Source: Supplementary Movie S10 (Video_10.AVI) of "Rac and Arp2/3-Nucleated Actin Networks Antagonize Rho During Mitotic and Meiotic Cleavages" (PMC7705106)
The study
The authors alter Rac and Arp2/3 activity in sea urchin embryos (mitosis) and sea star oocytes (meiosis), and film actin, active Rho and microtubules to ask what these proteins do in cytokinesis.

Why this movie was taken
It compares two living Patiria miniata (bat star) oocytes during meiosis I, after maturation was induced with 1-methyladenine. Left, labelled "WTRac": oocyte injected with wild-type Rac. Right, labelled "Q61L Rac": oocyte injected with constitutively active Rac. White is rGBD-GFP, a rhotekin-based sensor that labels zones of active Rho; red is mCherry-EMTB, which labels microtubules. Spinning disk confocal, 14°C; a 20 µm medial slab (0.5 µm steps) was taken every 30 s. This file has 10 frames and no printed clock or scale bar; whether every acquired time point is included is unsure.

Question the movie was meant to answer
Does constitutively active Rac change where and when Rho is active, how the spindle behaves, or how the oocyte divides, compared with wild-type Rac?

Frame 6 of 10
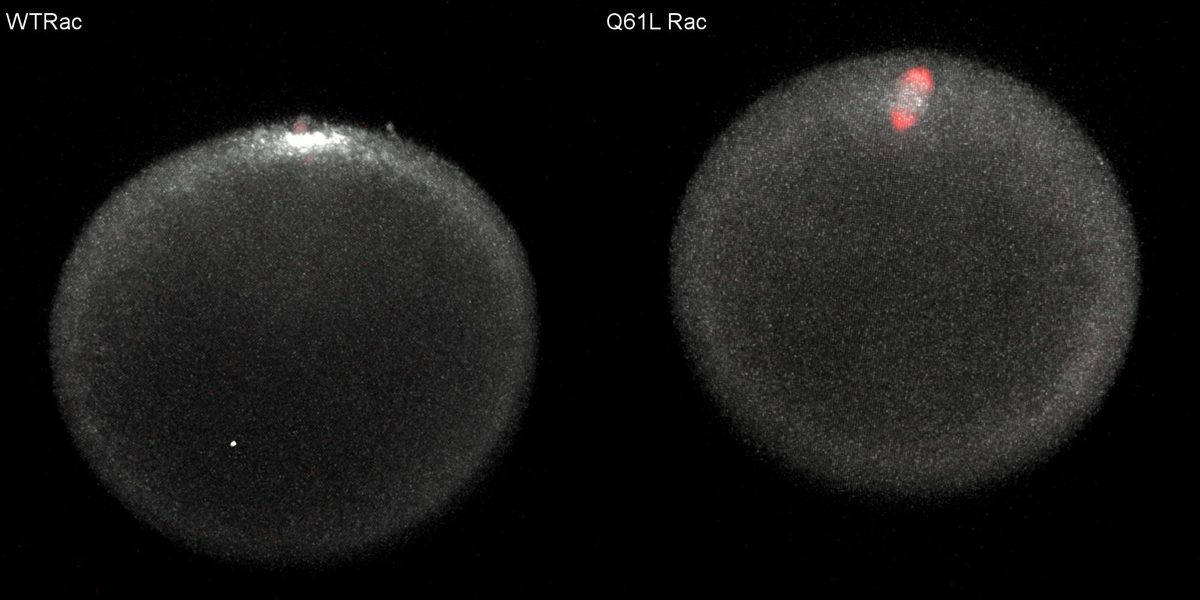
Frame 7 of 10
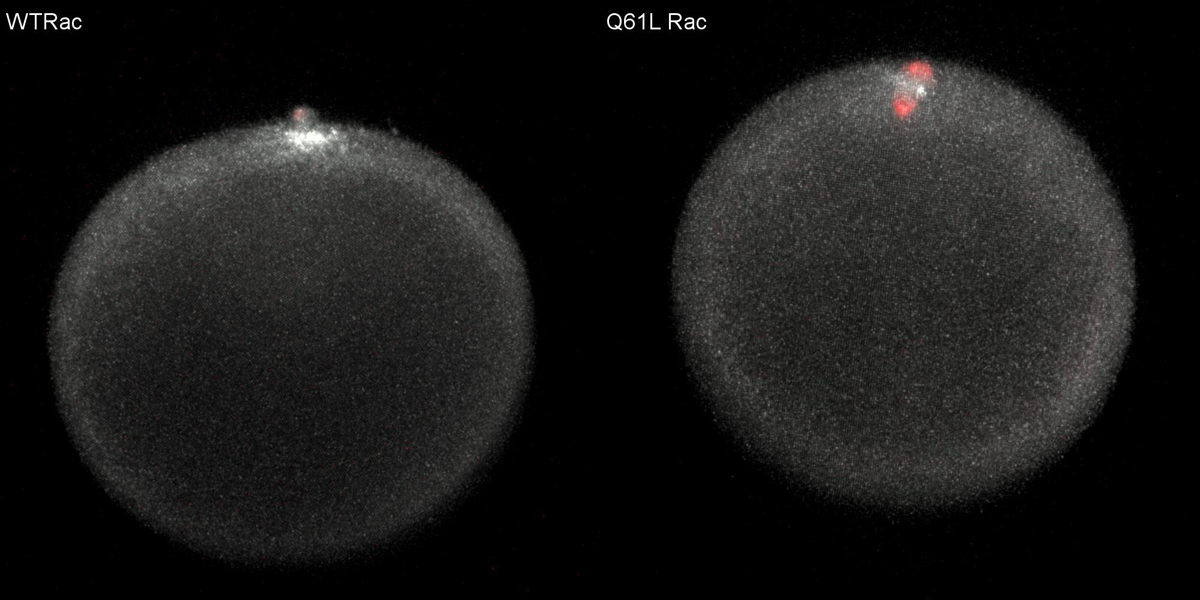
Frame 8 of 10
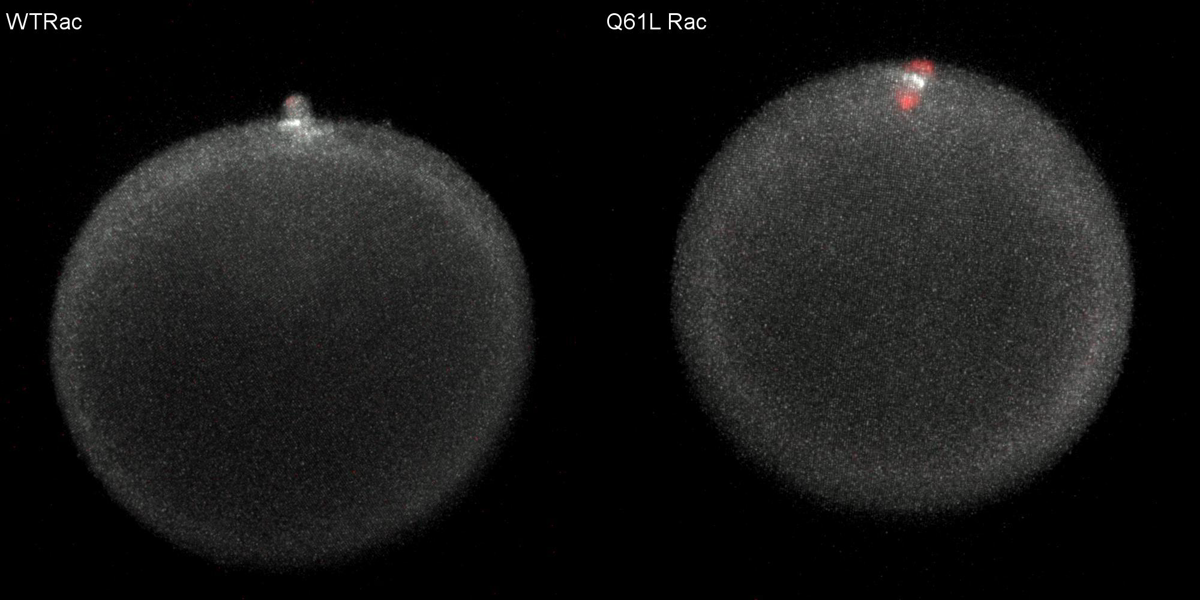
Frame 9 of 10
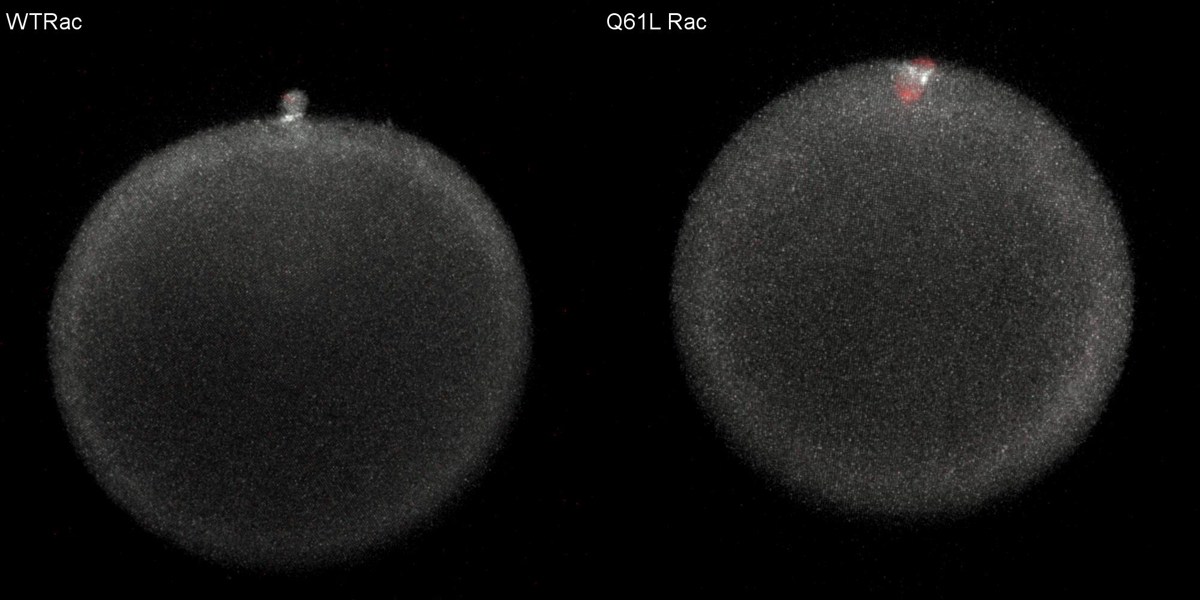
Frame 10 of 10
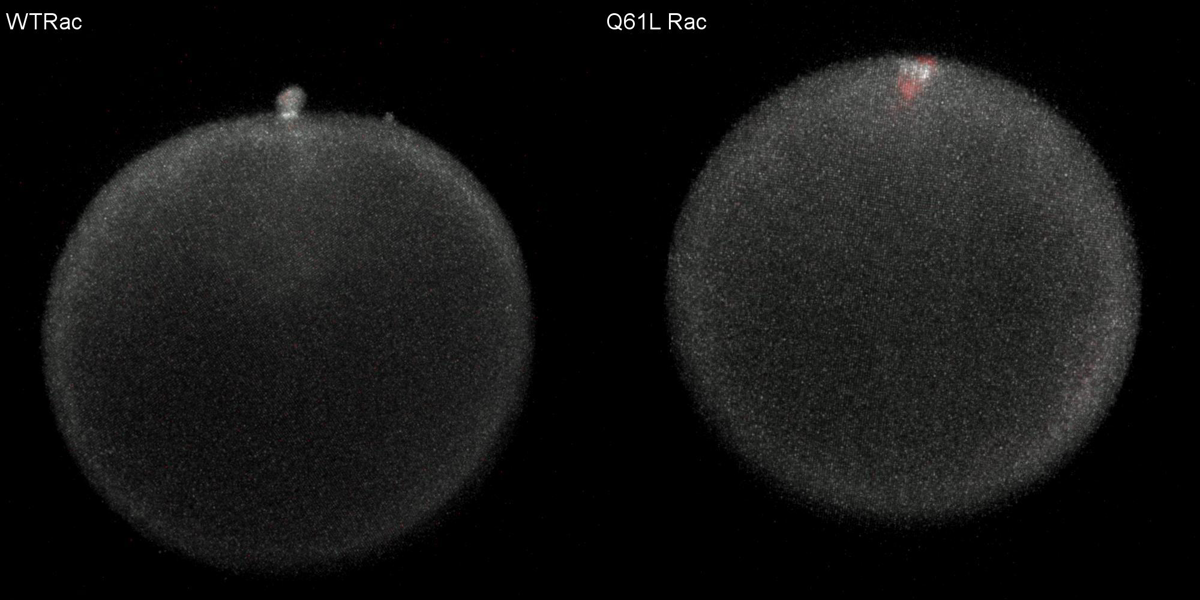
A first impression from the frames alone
A Rho zone forms on the spindle, apparently away from the outer cell surface, without a preceding cortical cap. Seen: rGBD appears as a speck beside the spindle middle (frame 6), becomes a lateral focus (7) and an oblique band between the EMTB patches (8), and in frames 9-10 reaches the smooth surface on one side only. Established: active Rho is normally membrane-bound, and Ect2 at the central spindle activates it on nearby plasma membrane. Inference: a bright zone that seems to start inside the cell needs explaining. It could be a narrow one-sided membrane invagination, Rho on internal membranes at the midzone, or sensor concentrated on the midzone. Its growth from one side and late contact with the surface suggest a lopsided furrow that cuts in without bulging out.

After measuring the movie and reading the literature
Rho lights up between poles without a bulge
In one sea star egg cell carrying always-on Rac, active Rho appears as bright spots between the two spindle ends even though no polar body bulges out; the paper already shows this in the same cell, and the flattened movie cannot tell whether the spots lie inside the cell or on its surface.

What would decide the reader's interpretation - a z-stack, a membrane marker, a non-binding sensor, C3 - is not in these files, so where the Rho zone sits stays open.

In normal sea star meiosis a wave of active Rho reaches the animal pole, a bulge forms, and a Rho ring closes at its neck; the WT half and S6 show this. The single Q61L Rac oocyte here has no strong cap and no bulge: its outline stays within 3 px of a smooth curve, against 13 px for the WT polar body. Yet Rho lights up between its poles.

The zone is real in 4 of 4 frames from 7 to 10. Its peak is 12-16 SD above cortical speckle and 2-3 px from the pole midpoint. Three details need care. The frame 6 speck (8.4-8.8 SD) barely exceeds other specks (up to 7.9 SD), so onset is not dated. Frame 7 is nearly one-sided as the reader said; a left focus is clear only in frames 8-10 (8-12 SD). And contact with the surface is undecided: signal beside the outer pole is stronger on the right, but the left foci lie nearer the outline. A tilted ring and a lopsided furrow both fit.

Depth is ambiguous. The focus appears 0.11-0.16 of a radius inside the outline, while the projected bright shell extends to 0.20-0.24. It may be surface cortex seen obliquely, or truly deep. Diffuse haze on the spindle before anaphase keeps sensor partition alive.

Repetition in movies is untestable: none of the 4 opened has Q61L alone. S11 has a centred Rho mass in 2 of 8 resolved sampled frames; S12 has none in 6, which goes against a general rule for active Rac.

The source paper reports the finding. Its text describes bright rGBD foci at the midzone of anaphase I spindles in Q61L oocytes that fail to protrude. Fig 5C shows the band, and Fig 5D has this cell and three others, 4 of 4 chosen examples with foci. Only sidedness and membrane location are undiscussed, and this movie does not settle them. The lopsided-furrow idea has a mouse precedent, where failed protrusion is followed by deep unilateral ingression.

Timing: figure labels suggest about 60 s per frame on the Q61L side and 30 s on the WT side (inference), so the halves should not be compared frame by frame.

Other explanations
These split the same evidence by location, so they are not additive with the figure above.
1. Surface cortex above or below the spindle projected onto it: about 40%. For: focus within the projected shell, softer margin (10-90 rise 0.06-0.10 of radius, WT 0.04-0.06), falling projected pole spacing. Against: tight midzone tracking, slab described as medial.
2. Real lopsided membrane infolding without a bulge (the reader's idea): about 25%. For: frame 7 nearly one-sided, right side stronger near the outer pole, mouse parallel. Against: no notch in the outline, starts away from it, left flank lit from frame 8. A fold facing the viewer would leave no notch, so that test is weak.
3. Rho active on internal membranes or the midzone without plasma membrane: about 15-20%. For: Fig 5D panels 2 and 3 show foci with no cell edge in view. Against: tightly cropped, could be en face cortex.
4. Sensor concentrated on the spindle without active Rho: about 15%. For: early haze. Against: foci are compact, late and at the midzone.
5. Noise or display artefact: under 3% for frames 7-10; not excluded for frame 6.

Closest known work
Nearest: PMC7705106, the source (opened): same cell, same foci, same lack of wave and bulge. Left over: only sidedness and membrane location, both unresolved here.
PMC7341875 (passages opened): mouse oocytes after Nampt or Mos depletion, protrusion fails and membrane furrows unilaterally deep in the oocyte, on the side nearer the midzone (Nampt). Same idea as the lopsided furrow; species and cause differ, and ingression itself was seen.
PMC5177604 (passages opened): human cells; ECT2 at the plasma membrane is required, and local recruitment gives a unilateral furrow.
PMC7571700 (passages opened): cites C. elegans meiotic furrows ingressing deeply towards displaced spindles.
PMC9206115 (passages opened): P. miniata meiosis, rGBD and RGA-3/4 at the polar body furrow; no Rac manipulation in the passages read.
PMC5636809 (abstract only): starfish surface contraction wave.

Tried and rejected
Noise: rejected for frames 7-10 with two nulls; not rejected for frame 6. Second focus from frame 7: an earlier reading, now narrowed to frames 8-10, because its 6.8-7.1 SD in frame 7 matches specks treated as noise elsewhere. V with arms on both sides: not supported by peaks; box means favour the right but are confounded by the rim. Notch or bulge in outline: none, with WT polar body as positive control. Strong hidden cap: not found, faint bump only. Depth from shell width: undecided. WT control in spindle coordinates: mostly failed, since its EMTB is too weak to resolve both poles in 8 of 10 frames. Literature: 6 searches found no rGBD midzone signal proven free of plasma membrane; limited to this index.

